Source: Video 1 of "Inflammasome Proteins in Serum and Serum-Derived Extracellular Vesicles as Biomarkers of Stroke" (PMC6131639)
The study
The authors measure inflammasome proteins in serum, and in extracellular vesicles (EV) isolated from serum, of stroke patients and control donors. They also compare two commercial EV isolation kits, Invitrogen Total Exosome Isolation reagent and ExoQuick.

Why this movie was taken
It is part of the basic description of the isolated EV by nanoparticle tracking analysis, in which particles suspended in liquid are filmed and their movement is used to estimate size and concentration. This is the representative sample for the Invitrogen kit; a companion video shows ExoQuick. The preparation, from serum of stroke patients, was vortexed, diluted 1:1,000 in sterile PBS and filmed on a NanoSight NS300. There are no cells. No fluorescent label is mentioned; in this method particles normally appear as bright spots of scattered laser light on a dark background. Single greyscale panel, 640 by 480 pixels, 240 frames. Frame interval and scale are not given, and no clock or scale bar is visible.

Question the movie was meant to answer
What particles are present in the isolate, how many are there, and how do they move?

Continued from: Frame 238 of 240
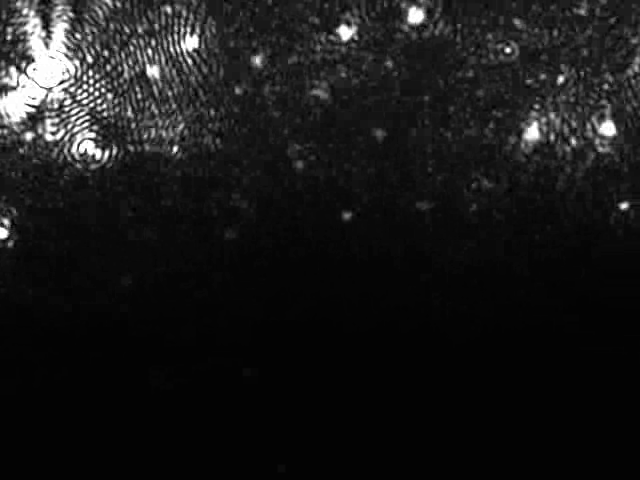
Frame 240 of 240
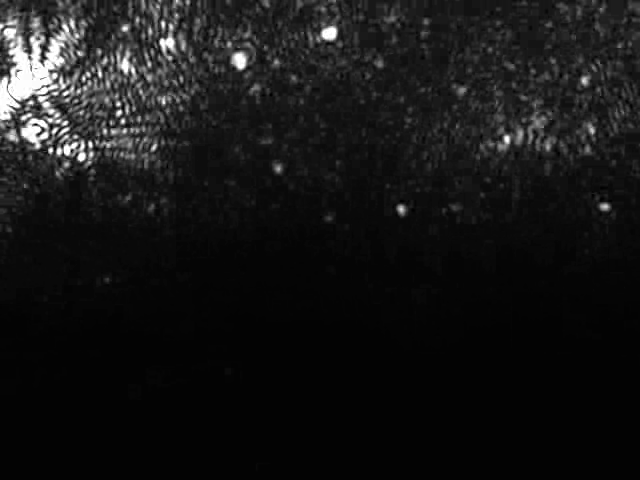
The flow carries the same isolate only 2 to 3% of the field width further, so few particles have left or entered; what changes is which of them scatter enough light to be detected. Of two bright scatterers farthest upstream, both collapse into faint fringed spots, while a particle near the dark region brightens as its neighbour dims. Another fades for one frame, then returns brighter along the expected path. Vesicles cannot grow or dissolve this selectively so fast, so focus, orientation or overlapping light is the likely cause.

Beside the dominant clump, a vague patch resolves into a ringed scatterer, probably present but masked before. The ringed body below breaks into beads of light without separating. The grid between it and the clump is replaced by wavy fringes, further favouring interference over a material link. The film thus ends on a mixed isolate whose visible count changes faster than its real particle population.

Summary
Cells release extracellular vesicles into blood. Here, material isolated from stroke patients' serum is suspended in saline, where particles have no motor and should move only by diffusion and with the liquid. Bulk flow dominated throughout, carrying most particles about 7 to 9% of the field width every five frames and repeatedly renewing the sample. The companion ExoQuick sample drifts at nearly the same rate, which favours a deliberate pump over chance convection. Some particles kept different speeds over tens of frames (about 9% for the second large clump against 7% for a ringed particle at frames 150 to 180), suggesting faster and slower layers. Differences read over only three to five frames are close to random wander.

Much larger scatterers, probably aggregates, crossed at about frames 39 to 96, 91 to 145 and 131 to 192, and another remained at frame 240. Each travelled as one body while its flares changed, probably through tumbling plus interference. Small particles blinked yet reappeared where the flow predicted, so they persisted undetected. No fusion, break-up or assembly was demonstrated. Frame intervals are unknown, so no times in seconds can be given.

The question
The movie answers partly. It shows a mixed isolate: many small scatterers (frames 1 and 240) and recurring coarse, probably aggregated material (frames 130, 150 and 165). It cannot tell vesicles from lipoproteins, protein aggregates or residual precipitant, nor show inflammasome cargo. Tracking of this kind cannot distinguish vesicle aggregates from large vesicles (PMC3760643), and lipoproteins outnumber vesicles in plasma by orders of magnitude (PMC10634195).

Number is not answered reliably. A simple count of bright spots rises about fivefold from the first frames to frames 136 to 180, mostly as glare and fringes spread; spots that travel consistently with the flow increase much less and do not follow the glare. Fringes therefore add false particles, while glare and blinking hide real ones, and the dim lower region is undersampled.

Motion is answered best. Beyond the shared drift, isolated spots wander across the flow, about 0.4% of the field width after one frame and 0.9% after eight. Their squared wander grows nearly in proportion to elapsed frames, as Brownian motion should. Without frame interval and scale this gives no size, and no dependence on brightness was established.

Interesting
First, coarse bodies recur. Polymer precipitation may clump vesicles with lipoproteins and protein, as others suspect for these kits (PMC5256994), or serum may already contain aggregates or vesicle–lipoprotein complexes. The ExoQuick film also shows large flaring bodies, so they are not peculiar to this kit. I am fairly confident they are large, but not of their origin. Electron microscopy, mock isolation without serum, and detergent, protease and apolipoprotein tests could separate these possibilities. Processing control serum identically would test any link to stroke.

Second, the second large clump scatters through several spokes that change independently (frames 150 to 178). One lower spoke keeps nearly the same direction from about frame 154 to 172 while others swing or fade, which argues against steady rotation in the image plane. It may be a rigid assembly of several parts rocking or tumbling in three dimensions. My confidence is low to moderate, because interference can mimic this. Imaging from two angles, or cryo-electron microscopy, could test it.

Third, small particles blink while continuing along the flow. Non-spherical shape, clustering or focus changes could cause this; my confidence in persistence is high for a few tracked examples, but low for cause. Membrane-dye and tetraspanin fluorescence, filmed with scatter in stopped flow, would show whether these are vesicles; spherical beads would reveal the optical contribution.

